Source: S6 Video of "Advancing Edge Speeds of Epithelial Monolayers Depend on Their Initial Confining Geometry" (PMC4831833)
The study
The authors grow epithelial cells (MDCK, and MCF7 breast cancer cells) to confluence inside circle, square or cross-shaped openings of a PDMS stencil on collagen I-coated plastic dishes. They peel the stencil off and follow the cells by time-lapse imaging, measuring motion with particle image velocimetry, to ask whether the shape of the initial confinement influences collective migration.

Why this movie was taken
It shows MDCK cells that had been confined in the cross shape, at the intersection of the arms; other movies show the cross vertices, MCF7 cells and blebbistatin-treated cells. No inhibitor is mentioned for this movie. Single panel, phase contrast (10X objective, inverted microscope with live cell stage), no fluorescent marker. The printed clock runs from 00:00 to 16:00 hrs after stencil removal; the caption gives 40 min between frames (the methods give imaging every 10 min). The file may repeat frames. Scale bar 200 µm. Cyan text is a title and copyright overlay.

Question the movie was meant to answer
How do MDCK cells at the intersection of the cross, both at the edges and inside the monolayer, move over time once the confinement is removed?

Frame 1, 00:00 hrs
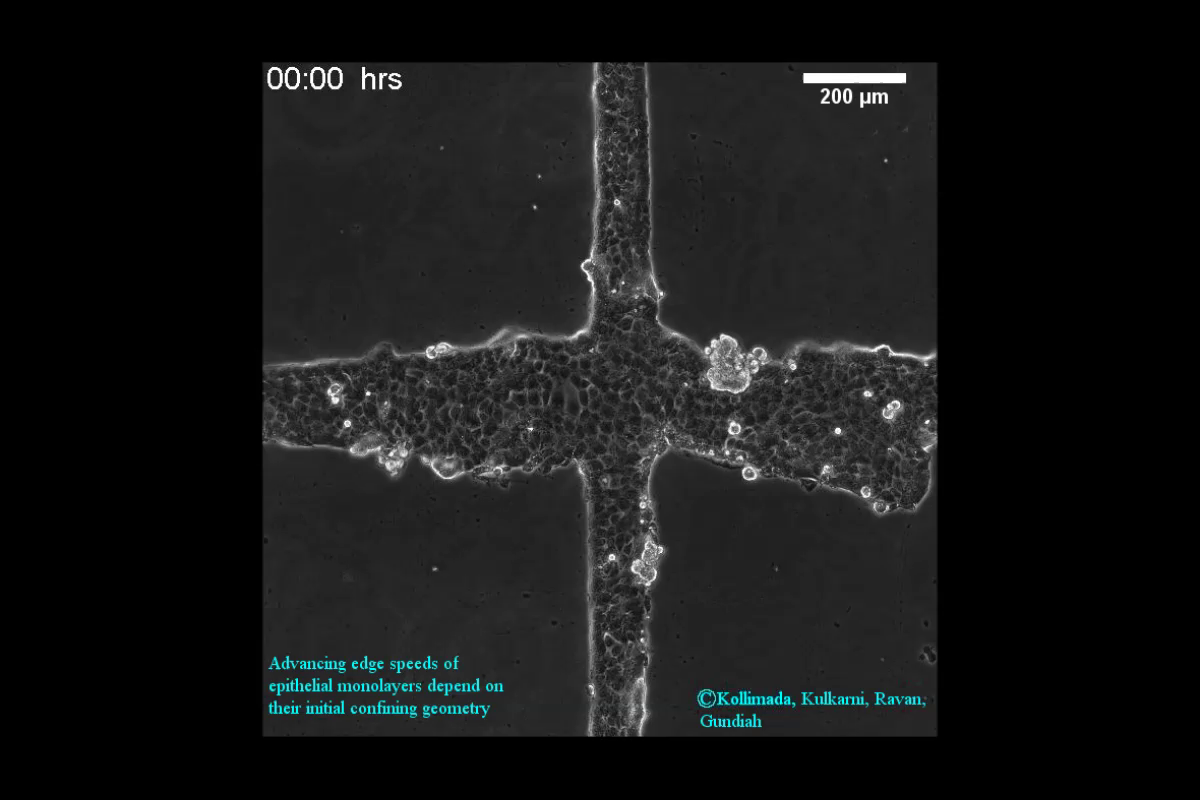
The system is an MDCK epithelium, a sheet of kidney cells joined by E-cadherin junctions and gripping collagen I through integrins. Each cell's actomyosin network pulls on its neighbours through those junctions, so the sheet carries force as one tissue. In other MDCK work, a newly exposed edge activates Rac and extends lamellipodia, while cells in the rows behind send out cryptic lamellipodia and are drawn along. Contractile actin cables can also run from cell to cell along a margin, especially where it curves inward.

Lifting the stencil has given these cells free collagen without the scraping of a wound, so the experiment can ask how starting shape guides movement. At the intersection, four re-entrant corners each bring two margins together around one open quadrant, and the interior cells connect arms of different width, roughly 100 and 250 µm.

The tissue still keeps its moulded shape. Its cells are packed in a confluent cobblestone, and most margins are fairly straight with a bright phase halo, suggesting a thick edge that has not yet flattened into broad lamellipodia. The bright round cells and clumps along the margins are probably loosely attached or dying cells, some perhaps disturbed by peeling. Movement cannot be judged from one frame.

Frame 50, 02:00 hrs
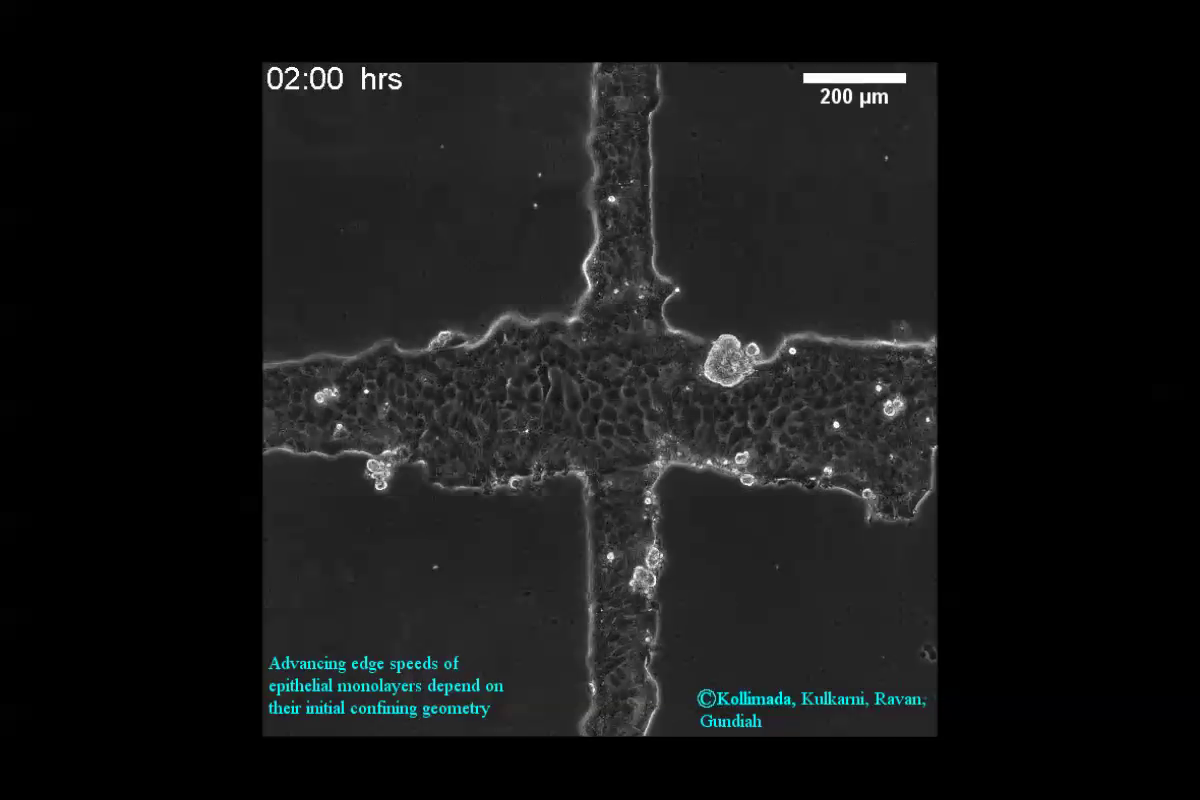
The epithelium has begun to spread, and its edge cells are not all starting together. The margins along the wider arms have bulged outward by roughly 20–30 µm in places, and the upper narrow arm has become scalloped, while the left margin of the lower arm has barely moved. These bulges are probably groups of neighbours extending lamellipodia together, though phase contrast does not resolve the protrusions clearly.

Inside the intersection, cells look broader, partly because video compression blurs them, and a few left of centre lie lengthwise across the wide arm, toward its free margins. At least one of them was already long at the start, and the interior as a whole is not yet aligned, so pull from the edges has reached it only weakly, if at all.

At the upper right corner, one point has advanced, leaving a smooth inward arc beside it, as expected of a margin under tension, perhaps from an actin cable.

The large aggregate has compacted and smoothed, so at least some of its cells are probably alive and cohesive, rather than dying as I suggested.

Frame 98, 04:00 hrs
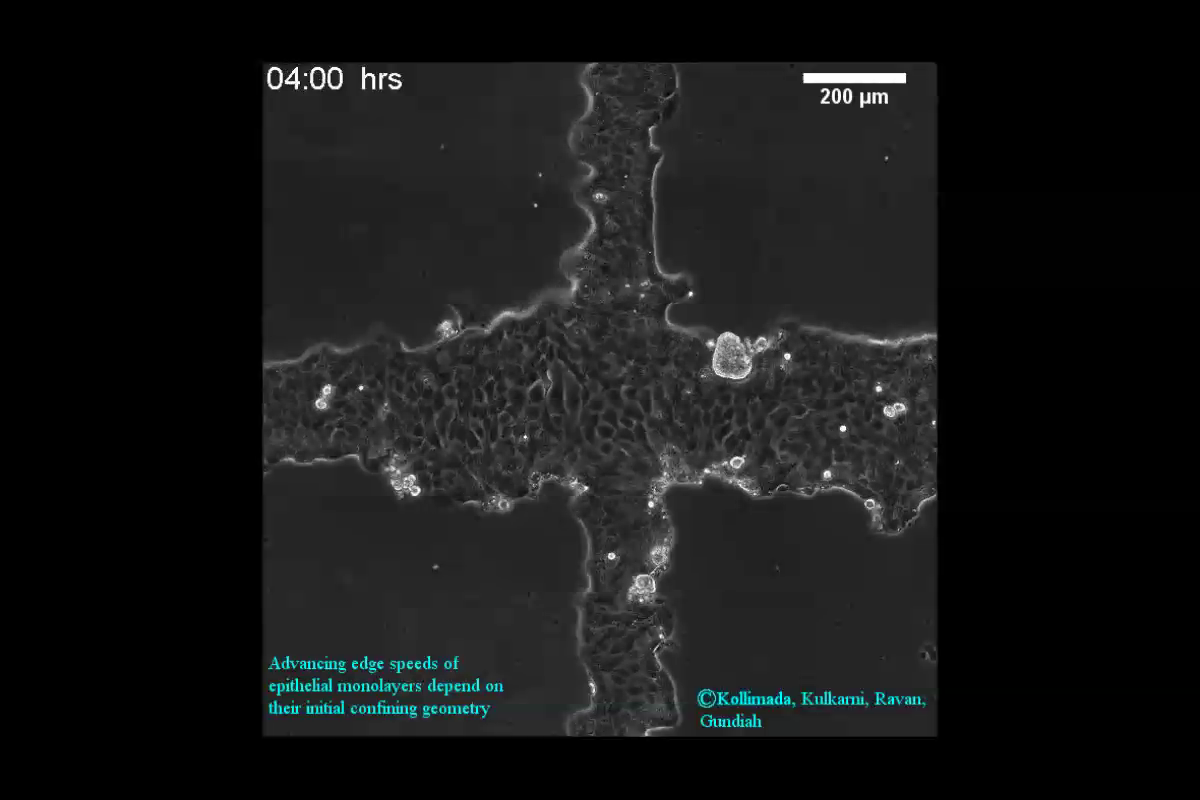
The epithelium is now spreading faster, and neighbouring edge cells are cooperating in local groups. Along the left margin of the upper arm, the shallow scallops have grown into rounded lobes, some about 40 µm farther out, while the straight stretch opposite has hardly moved. This suggests some groups have built strong lamellipodia while others stay contractile or have not yet polarised. The previously slow lower arm is now bulging too, particularly toward its far end.

The re-entrant corners are behaving differently. The upper left one is filling obliquely as both its margins advance, whereas at the upper right the tip has moved out about 30 µm and the arc behind it has stayed smooth and nearly fixed. That supports a margin under tension, though no actin cable can be seen. The lower left corner lags. The lower right has moved out by roughly 35–50 µm but keeps a sharp notch lined with bright debris, so a corner can advance without rounding off.

Inside the intersection, more cells are stretched across the wide arm, some pointing toward the filling corner, consistent with outward pull passing through cell junctions.

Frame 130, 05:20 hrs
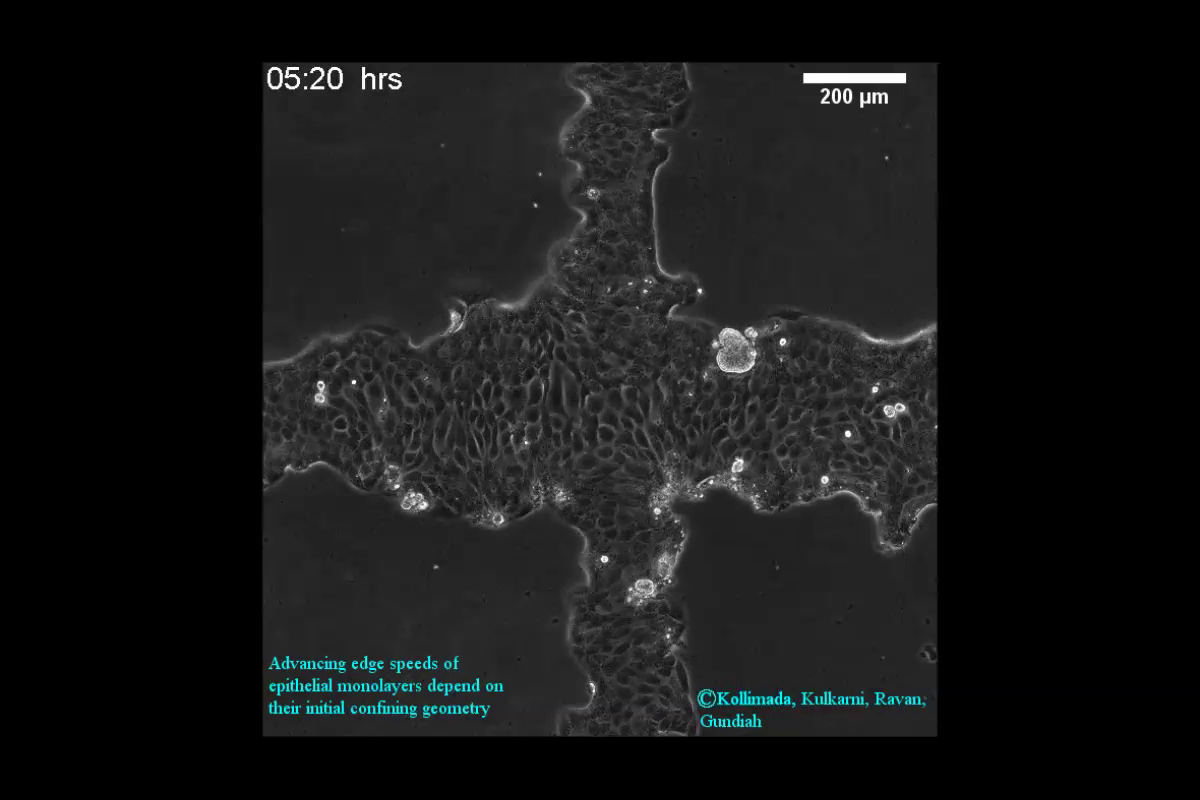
The epithelium keeps advancing, and the lower left corner, which I described as lagging, has now caught up. Its two margins have moved out together and filled the notch by roughly 40 µm, leaving the debris that marked the old edge lying over tissue. The lower right corner also advances, by about 30 µm, and still keeps its notch.

The left side of the upper arm and its corner have gained another 20–30 µm, while the long smooth margin opposite moves only a few micrometres, probably because its cells remain contractile. One margin is therefore held while the corners around it move, so a concave shape alone does not set the pace. On the lower margin of the wide right arm, one group is narrowing into a finger between concave flanks, as when leader cells pull on tethered neighbours.

Inside, cells left of centre remain elongated toward the wide arm's free margins. At the neck of the lower arm, however, cells are starting to stretch crosswise, between its two corners. Tension probably follows the nearest free edges, though phase contrast cannot measure it.

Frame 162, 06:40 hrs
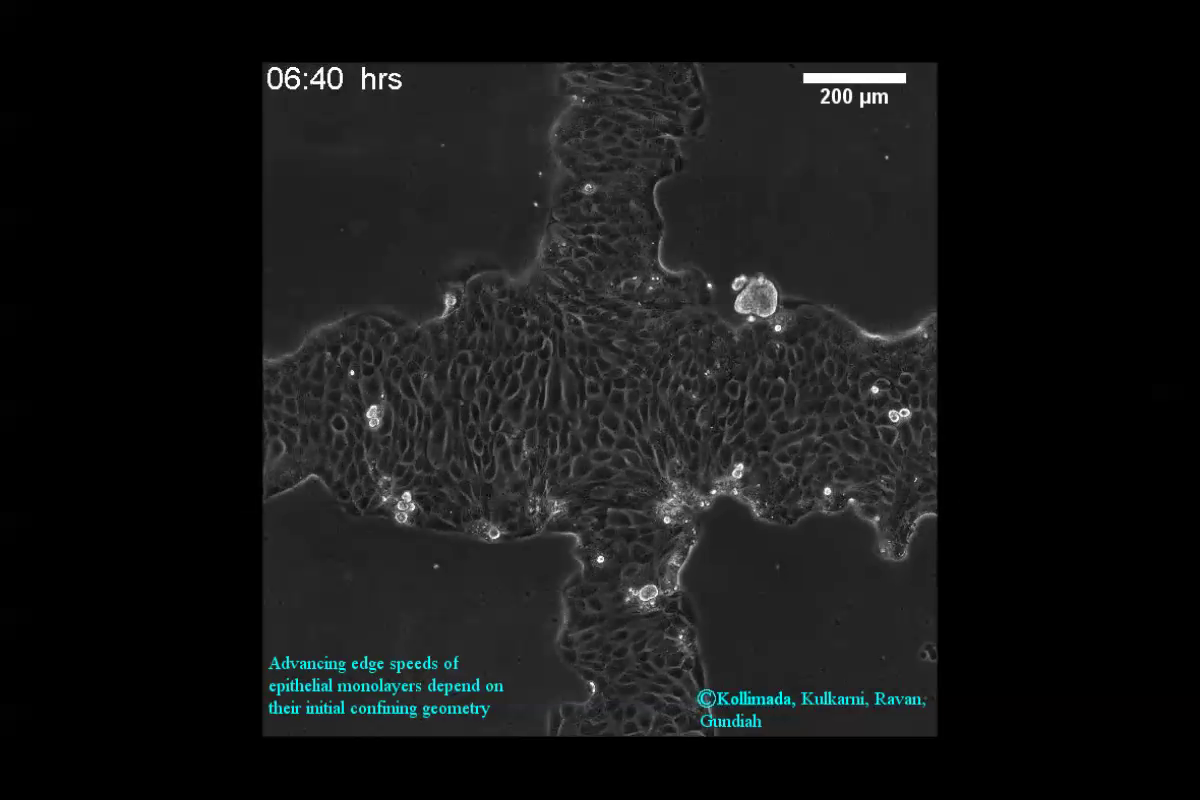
The front is evening out as lagging edge cells catch up with their neighbours. On the left side of the upper arm, the notches between lobes moved out by up to about 70 µm while the lobes gained much less, leaving a smoother margin. Pull from the lobes, lamellipodia in the notches, or both could do this.

The long margin opposite is now giving way from its far end, where cells advanced about 45 µm; a shorter concave stretch still holds beside the corner. The upper right corner's tip has merged with the wide arm's advancing margin. At the lower right, cells filled the pocket beside the lower arm by about 40 µm, but the notch under the bright debris moved only 10–15 µm, so the slow stretch has narrowed to that point.

Inside, cells lie lengthwise across whichever arm they occupy, now clearly including the upper arm, and their orientation turns obliquely at its base. This strengthens the idea that tension follows the nearest free edges.

The large aggregate shifted roughly 100 µm after 06:00, faster than the sheet around it, so it is probably loosely attached and a poor tracer of epithelial movement.

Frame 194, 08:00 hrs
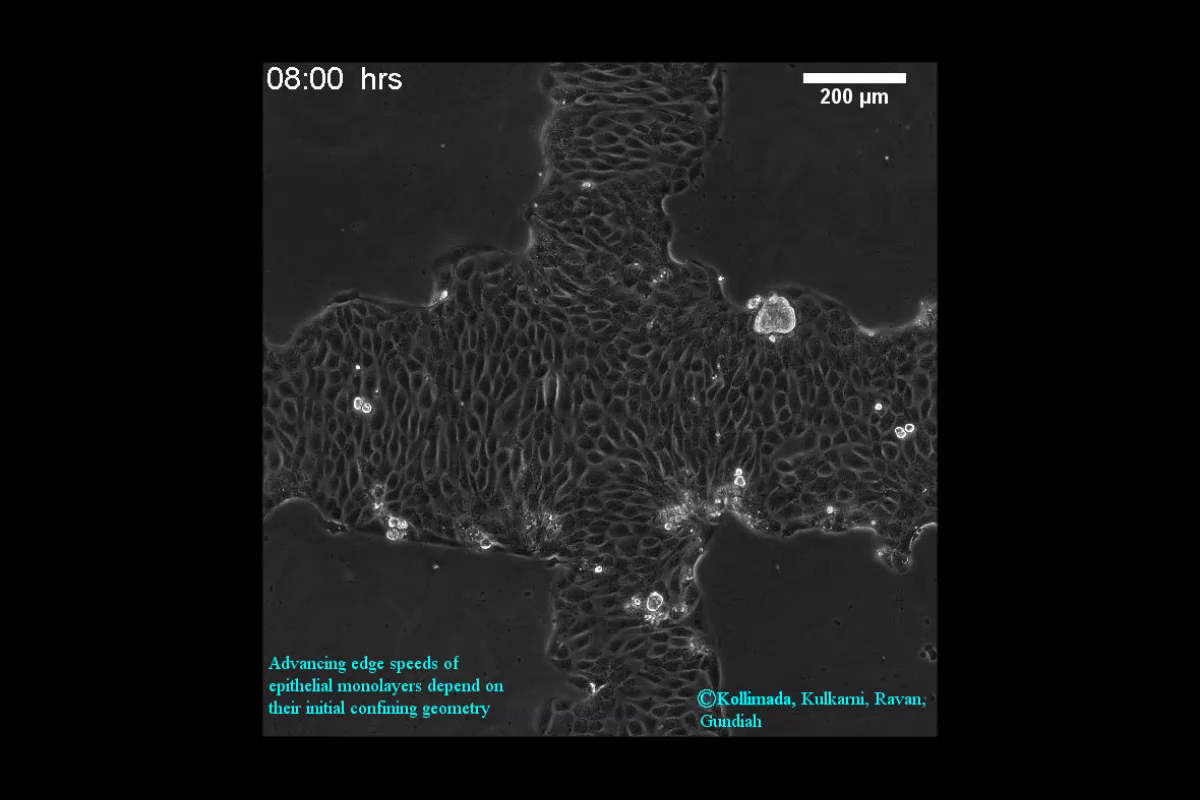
The epithelium is still spreading while its cells straighten part of the margin. Along the lower left margin, formerly bumpy edge cells now form a long, nearly straight front of about 400 µm, as its left-hand notch and the corner filled in by roughly 50 µm. Thin cells appear drawn out along it. Edge tension, perhaps from an actin cable, could do this, or lagging cells may simply have crawled forward. The upper left shoulder gained about 40 µm as a broad lobe.

The held stretch at the upper right has shortened further and crept out about 20 µm. The lower right notch moved only about 10 µm by 07:20, then about 25 µm more, so its hold is loosening. Interior cells fan toward the bright clumps beside it, suggesting that pull converges there.

The finger on the right arm barely lengthened and its flanks kept pace, so it is not behaving as a strong leader. In the upper arm, crosswise elongation is now more uniform. The large aggregate slid about 75 µm back toward the sheet by 07:20, which supports loose attachment.

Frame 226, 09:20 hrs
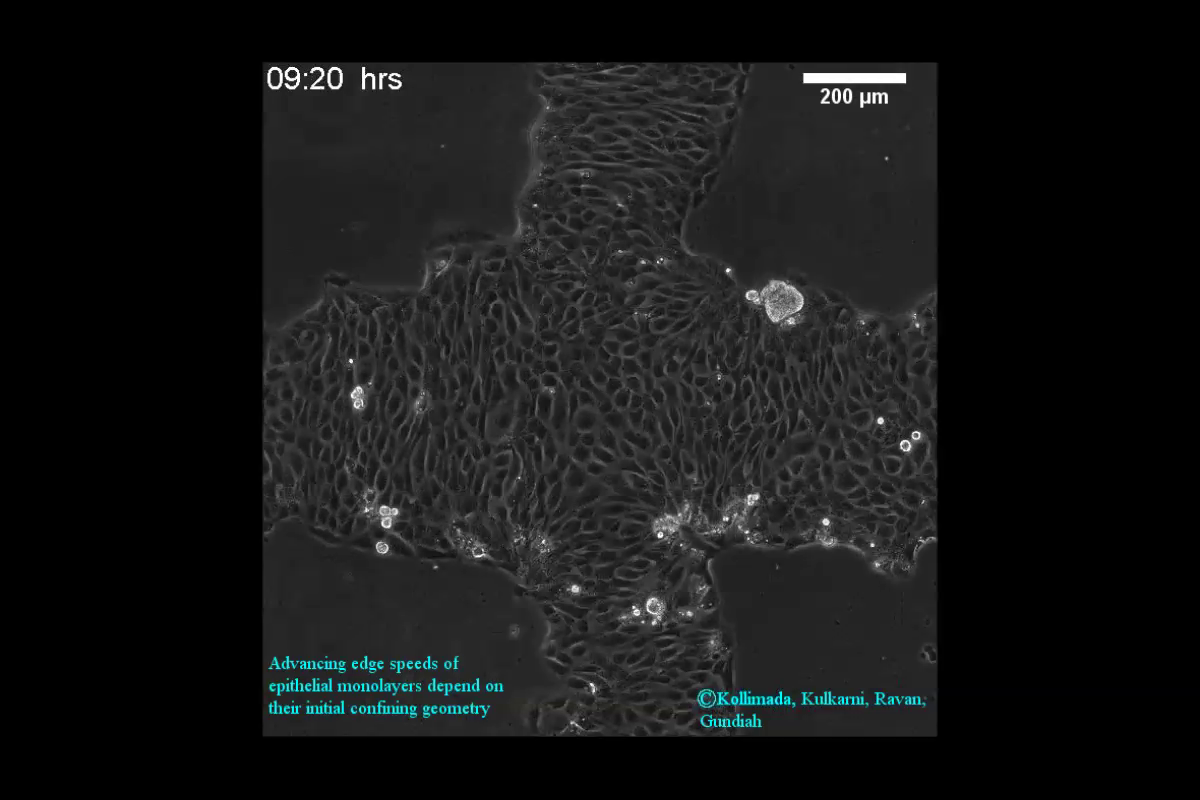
The lower right notch has now let go. Edge cells there moved out beneath and past the bright clumps by about 60 µm, mostly before 08:40, and left a nearly straight margin beside them. The adhesion or contractile tension that held this margin probably gave way to lamellipodial spreading. Interior cells still fan toward the clumps, so their alignment outlasts the notch and may reflect a local attachment there or slow reorientation.

At the lower left, cells near the corner advanced about 60 µm, roughly twice as far as those farther along the same front, turning the corner into an oblique margin. Crawling from both sides and edge tension could both contribute. The right arm's finger is being absorbed as its flanks catch up, again arguing against a strong leader.

The upper right arc is opening as the arm above it widens. In the centre, two bright, stretched cells were replaced by a granular cluster that then faded, possibly cell death or extrusion.

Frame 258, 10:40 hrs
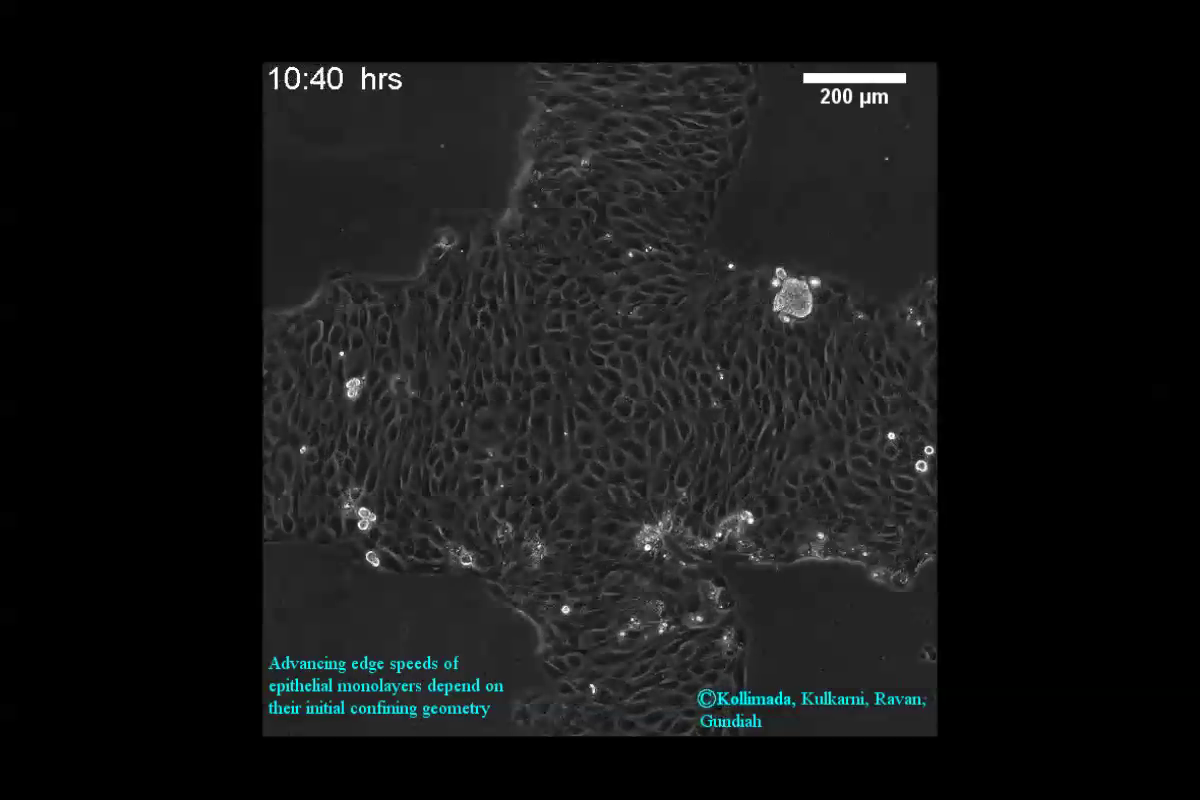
The epithelium is now drawing apart from its intersection, and the last strongly concave stretch is giving way. At the upper right, the smooth arc has moved out by roughly 50 µm, partly before and partly after 10:00, and lost much of its bright halo. Its edge cells have probably flattened into lamellipodia that overcome the contractile tension I suspected there.

Small bright bodies riding on the sheet report the same spread inside: those in the upper arm drift outward along it, those near the lower margin move down, and those in the left and right arms move away from the centre. They are imperfect tracers, but their agreement suggests that interior cells are moving with the edges, not just stretching.

The clump near the lower right corner has shifted about 35 µm down and left, so it is not firmly pinned to the dish. In the lower arm, a rounded body broke into granular material by 10:00, possibly a dying cell. I called the right arm's finger absorbed too soon; tip and flanks have advanced together by about 20–25 µm, leaving it intact.

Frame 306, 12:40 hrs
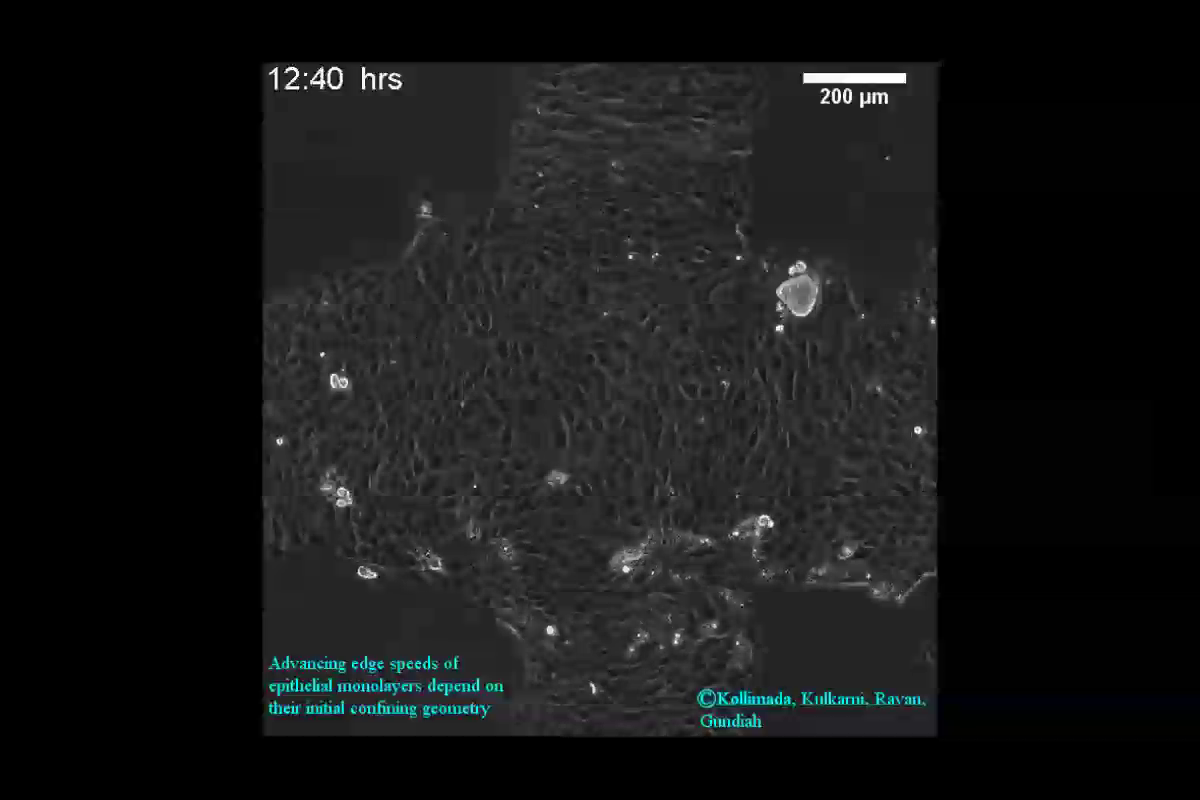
The epithelium keeps drawing apart at its centre, now most clearly where the lower arm joins. Two clumps there have separated by roughly 90 µm, one moving left and down while the other moved right. As loose riders they are imperfect tracers, but bodies in the left and right arms also moved 30–65 µm away from the centre, so the sheet beneath is probably being stretched by its advancing edges. Most particles in the middle of the upper arm's base moved less than about 25 µm, and one shifted about 40 µm toward that arm's right margin, so the outward drift I described there has not continued.

At the upper right, edge cells have filled most of the old arc, advancing up to about 65 µm and straightening the arm. The lower right margin has moved almost 50 µm while its finger tip moved about 30 µm, so followers are now absorbing the finger.

Near the centre, a cell brightened by 11:20 and a granular cluster lies nearby, probably extrusion or death, although division is possible. Softer image detail prevents judging whether cell alignment or flatness changed.

